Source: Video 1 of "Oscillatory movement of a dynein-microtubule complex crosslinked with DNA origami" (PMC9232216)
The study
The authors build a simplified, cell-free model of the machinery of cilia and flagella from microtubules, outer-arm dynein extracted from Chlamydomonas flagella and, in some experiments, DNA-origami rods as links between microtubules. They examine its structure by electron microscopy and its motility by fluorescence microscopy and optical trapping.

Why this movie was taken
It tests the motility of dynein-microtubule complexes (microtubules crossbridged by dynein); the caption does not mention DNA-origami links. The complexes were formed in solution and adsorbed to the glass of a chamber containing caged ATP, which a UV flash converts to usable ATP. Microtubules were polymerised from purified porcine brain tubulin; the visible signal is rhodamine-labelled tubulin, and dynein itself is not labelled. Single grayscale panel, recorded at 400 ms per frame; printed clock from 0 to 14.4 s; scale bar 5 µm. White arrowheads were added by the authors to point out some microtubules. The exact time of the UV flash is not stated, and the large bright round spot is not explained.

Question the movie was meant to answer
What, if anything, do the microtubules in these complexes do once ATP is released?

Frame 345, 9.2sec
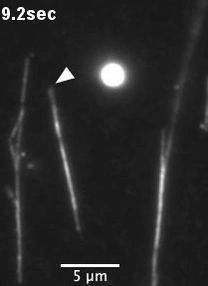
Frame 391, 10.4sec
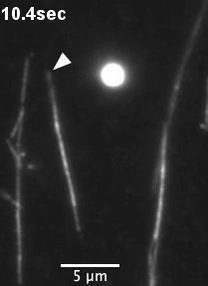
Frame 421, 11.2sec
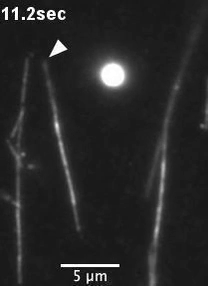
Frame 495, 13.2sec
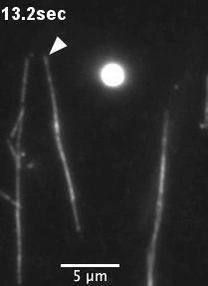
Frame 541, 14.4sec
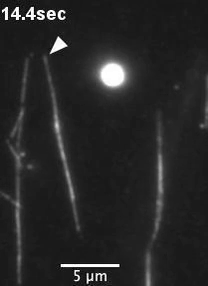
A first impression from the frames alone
A free-ended bundle develops and keeps a smooth bend after sliding stops. Seen: from about 11.6 s the bundle offsets from the segment remaining at the edge of view. By 14.4 s it has a bend at a dim stretch, an opposite gentler curve above, and an upper end that swings toward the short complex. Bright marks no longer advance along the bundle between 13.2 and 14.4 s. Known: a passive elastic bundle with an unloaded free end should straighten. Inference: the sustained curve needs either glass contacts at more than one point or internal shear from dynein held between microtubules. Internal shear would be a minimal form of sliding converted to bending, with the pinned lower segment acting as the base. This would be the most axoneme-like event in the movie.

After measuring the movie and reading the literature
Bend where two microtubule bundles nearly slid apart
In one of three complexes, the thin strand left joining two parts of a bundle bent as dynein slid microtubules out of it, but the upper part was already held still, so this is not evidence of a free, cilium-like bend.

Cause first: no test available here shows why this bundle bends, and the one dynamic test that could be run was negative. Image-to-image thinning of the joint does not predict either the bend or the lower segment's movement. What follows rests on one event, in 1 of 3 complexes in one movie.

Video 1 shows outer-arm dynein pulling microtubule bundles apart after ATP release. The first reader proposed that dynein shear was bending a free-ended bundle, a primitive form of ciliary bending.

The bend exists. The future hinge had an angle of 3.8-4.1° in all eight pre-flash images, 12° at 13.2 s and 19° at 14.4 s. The lower segment ended 0.57 µm to the side of a fixed upper axis, while the bead drifted about 0.07 µm.

Timing and mechanics differ from the reader's account. The offset begins at about 10.0-10.4 s, as a sliding microtubule's tail leaves and lower filaments splay. Another microtubule then slides 1.05 µm and stops by about 14 s. The bend grows throughout, so a settled shape is never seen.

The upper bundle is not wholly free: one mark stays within about a pixel while three neighbouring marks slide past. The bridge is thinnest between the two opposite bends, at about 0.4 of the intensity on either side. The simplest picture is two bundles held separately and joined by one or two microtubules that must curve when the bundles are misaligned. That the lower bundle is anchored beyond the field is inferred.

Several measurements do not favour this. Hinge jitter is no larger than upper-bundle jitter, and the upper bundle jitters more than most of the short complex. The bridge gained about 50 nm of extra contour between 13.6 and 14.0 s, which needs slip or slight approach. Buckling therefore stays possible, although axial movement of the lower segment over 13.6-14.4 s was only about 20 nm.

The short complex also stopped at about 14 s, so low ATP may explain the halt.

The paper does not mention this bend in the text or figures opened. It reports bending only for origami-linked complexes, where a kink at a split region relaxes and returns. Lasting dynein-sheared curves are published elsewhere (PMC8728166).

The observation is partly confirmed; the free-end premise fails and the axoneme-like reading is unsupported. A longer recording that includes the lower end, with labelled glass contacts, would settle it.

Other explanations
1. Internal dynein shear bending a free bundle (first reader): about 8%. For: dynein is active; sliding accompanies early bending; contour excess rises late. Against: upper bundle has a stationary mark; bend lies at the thinnest stretch; angle grows fastest (13.2-14.4 s) as sliding falls to zero. Shear within the hinge between two held bundles is not excluded (see novel case).
2. Compressive buckling of the bridge: about 15%. For: about 50 nm extra contour. Against: after correction by the static zone, the lower segment moved axially only about 0.25 px (20 nm) from 13.6 to 14.4 s; earlier axial registration is too noisy (-1.25 to +1.75 px) to judge. The visible slider moves away from the hinge.
3. Rigor locking as ATP runs out: possible contributor, not exclusive. For: the independent short complex also stops by 14.0 s (0.01-0.03 µm/s; 2 of 2 tracked complexes). Against as sole cause: the bend grows after the stop.
4. Flow on a weakly held lower segment: about 8%. For: a freed blurred filament drifts alongside. Against: bound spots and neighbours do not shift.
5. Stage drift, focus or display: about 2%.
The rest is unassigned.

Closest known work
PMC9232216 (opened, source), Fig 8 supp 1 / Video 3: same dynein sliding, split thin region and lateral bend of several hundred nm; differs in origami links, recurrence and one attached end.
PMC8728166 (opened in passages): nearest outside paper. Two microtubules from one seed, sheared by axonemal dynein until they stall in a strongly curved static state, or oscillating. Same: lasting bend with dynein between microtubules. Differs: ends clamped to each other, no sliding apart.
Left as new: only one example of a bend at the last bridge of an origami-free bundle that is coming apart.
Aoyama and Kamiya 2005, Brokaw 2009: not opened, known through citations. PMC12056559: abstract only, different geometry.

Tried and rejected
Wholly free-ended bundle: rejected by the stationary mark. Stage drift: rejected. Bend only after sliding stopped: rejected. Step coupling of thinning to bend or to lower-segment shift: tested, negative. Offset of 0.82 µm from a moving axis: replaced by 0.57 µm. Earlier claim that the lower segment moves in steps matching thinning: withdrawn. Axial motion of the lower segment before 13.6 s: too noisy. Threshold tip tracker on the short complex: failed on the arrowhead; trailing edge used. Origami-control trace worked for ~45 rows only. Centreline at the fork, 10.4-11.2 s, unreliable.

